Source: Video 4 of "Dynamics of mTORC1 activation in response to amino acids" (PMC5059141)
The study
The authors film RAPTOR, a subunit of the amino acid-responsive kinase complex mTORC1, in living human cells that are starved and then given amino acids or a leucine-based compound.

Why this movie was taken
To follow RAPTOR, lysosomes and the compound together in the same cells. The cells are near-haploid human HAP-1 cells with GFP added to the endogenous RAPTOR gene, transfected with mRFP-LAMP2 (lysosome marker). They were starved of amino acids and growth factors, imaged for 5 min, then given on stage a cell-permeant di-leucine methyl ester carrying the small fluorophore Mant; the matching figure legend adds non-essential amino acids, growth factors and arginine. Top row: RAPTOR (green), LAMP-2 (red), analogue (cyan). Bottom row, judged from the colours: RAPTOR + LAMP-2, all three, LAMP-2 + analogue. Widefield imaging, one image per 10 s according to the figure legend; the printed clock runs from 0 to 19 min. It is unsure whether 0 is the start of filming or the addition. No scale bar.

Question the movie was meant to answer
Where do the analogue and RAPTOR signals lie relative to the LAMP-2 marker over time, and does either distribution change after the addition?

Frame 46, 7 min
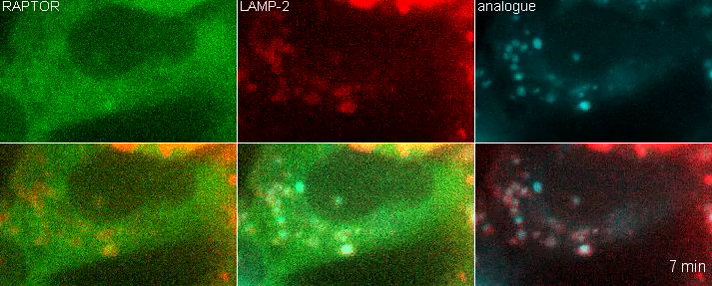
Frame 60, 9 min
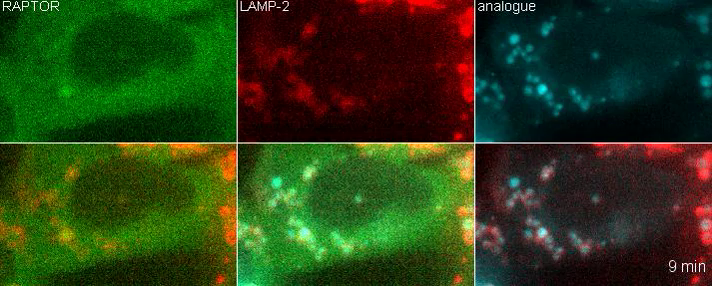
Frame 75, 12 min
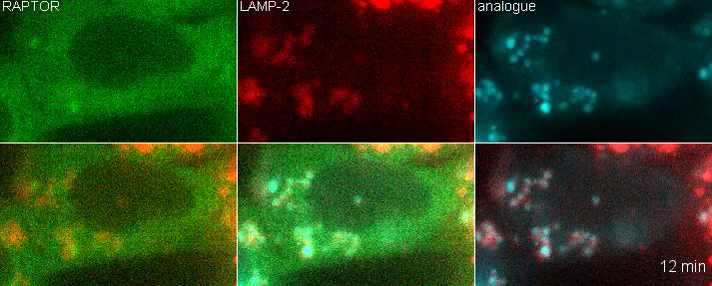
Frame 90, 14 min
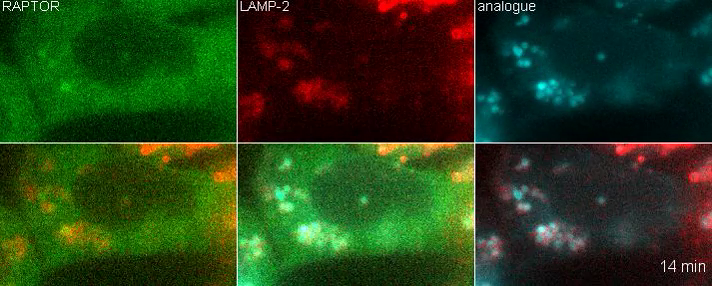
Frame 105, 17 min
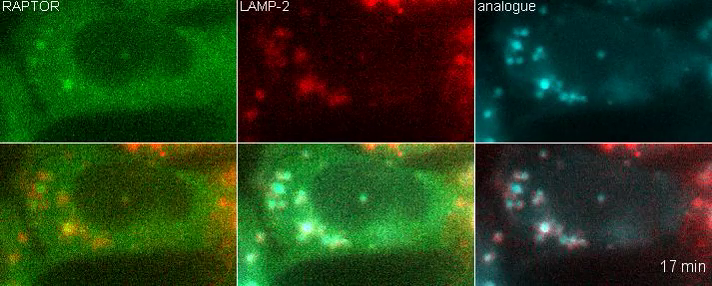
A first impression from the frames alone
Neighbouring lysosomes all load the leucine ester, but apparent RAPTOR docking is concentrated on one. Frames: many LAMP-2 vesicles hold analogue, yet one carries a distinct RAPTOR spot from about 6-7 min. Only a few others show weaker spots later, and most RAPTOR stays cytosolic. Established: docking needs Rag-Ragulator on the lysosome and an amino acid signal. Inference: individual lysosomes in one cytoplasm may differ in Rag-Ragulator content, cathepsin C activity or leucine release, so mTORC1 recruitment could be decided organelle by organelle. Bleed-through, autofluorescent contents, stacked vesicles, and weak docking hidden in widefield haze remain alternatives.

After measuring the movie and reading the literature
RAPTOR appears first on the fullest lysosome
In one filmed cell, a fluorescent leucine compound fills about twenty lysosomes, and the nutrient-sensing protein RAPTOR shows up first on the fullest one and later on a few others, which the authors themselves already reported.

The test that would settle the cause could not be run: none of the movies or figures I opened shows a probe-loaded cell without GFP in the green channel, or a Rag-deficient cell. What follows is one cell, with two organelles followed.

When the starved cell receives the fluorescent di-leucine probe, some twenty vesicles fill, but RAPTOR does not gather equally on them. The first reader was right. Probe appears at frames 28-29; about 70 seconds later the fullest LAMP-2-positive vesicle below the nucleus carries a green spot. It is above the noise limit in 95% of the 82 frames where it was found, against 1.9% at the same positions before the addition. Its neighbours show almost none at first (0.85 units, noise sd 4.3). Weaker green maxima are no evidence: those above 14 are as frequent before addition as after. Nor is the rule strict: in 26 of 85 frames the brightest vesicle is not the greenest.

The concentration on one vesicle is an early state. Green-positive vesicles rise from about 1 to 6 per frame, and the dim majority also gain green on average, so part of the apparent choice is weak docking under the widefield haze.

A constant leak of probe into the GFP channel does not explain this. In both organelles followed, green rises at unchanged probe, and the second, B, limits the leak to about 5%. Green fluorescence building up inside loaded vesicles remains possible, as the ring test was indecisive. Against it stand the one-minute onset, the ring in Fig 6E, and puncta that form with ordinary amino acids but hardly with concanamycin A.

Seen, then, is an unequal green signal, ordered mostly by load and time. Untested is the reader's mechanism, that Rag-Ragulator, cathepsin C or leucine release differs between lysosomes. B, which is as full as A at some early times but turns green minutes later and has almost no LAMP-2 contrast, hints that load is not everything, but it is one body.

The paper already reports the finding: not all labelled lysosomes became RAPTOR-positive, and usually the strongest-staining one did so first, with examples in Fig 6D and counts in Fig 6F. Figs 6, 6 supplement 1, 7 and 7 supplement 1 add no leak control. Only B's delay is left over, and it needs a GFP-free control before it means anything.

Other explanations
1. Constant Mant bleed-through: rejected as main cause (<3%). Green rises at fixed analogue in both organelles followed. B's early G/C of 0.05 caps leak near 5%, small beside A's 20-36.
2. Green luminal fluorescence growing with time (Mant photoproducts or autofluorescence in heavily loaded vesicles), about 20%. Fits the steepness, B's slow rise and the late convergence of G/C (A about 0.48, B 0.40). Against: A green within about 70 s. Not testable here; the radial test was undecided (half-widths G 5.0, C 4.1 in A; 4.5 and 4.2 in B, but 3.4 and 4.2 in B after recentring).
3. Stacked vesicles or more membrane in A, about 20% as contributor: red half-width is 7.0 px. Does not explain compact B.
4. Weak docking hidden in haze: likely for dim vesicles, whose mean green rises from 0.85 to 6.4, so all-or-none selection is too strong.
5. Organelle-specific Rag-Ragulator or leucine release: about 25% as contributor; B's delay fits, nothing tests it.

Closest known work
PMC5059141 (source; opened): nearest, states the same finding; left over are only the per-vesicle numbers and the delayed LAMP-2-dim B. PMC11405869 (lysosomal TBK1) and PMC12849086 (peripheral lysosomes): opened by keyword, no passage on lysosome subsets matched. Abstracts only, not opened: PMC7923692 and PMC7078236 (lysosome position and number), PMC4900541 (FLCN and lysosomal leucine). My ten searches found no open paper measuring RAPTOR against amino acid load lysosome by lysosome; absence from such searches is weak evidence.

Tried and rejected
Nearest-neighbour tracking of A failed and a second linker slipped at frames 46-54; replaced by per-frame selection. Counting all green maxima above 14 gave as many before as after addition. The ring test was inconclusive. LAMP-2 contrast added nothing as a predictor of green (R2 0.556 to 0.558). The spot over the nucleus (C about 40, G 2-22, with LAMP-2 signal) gave no clean leak estimate.

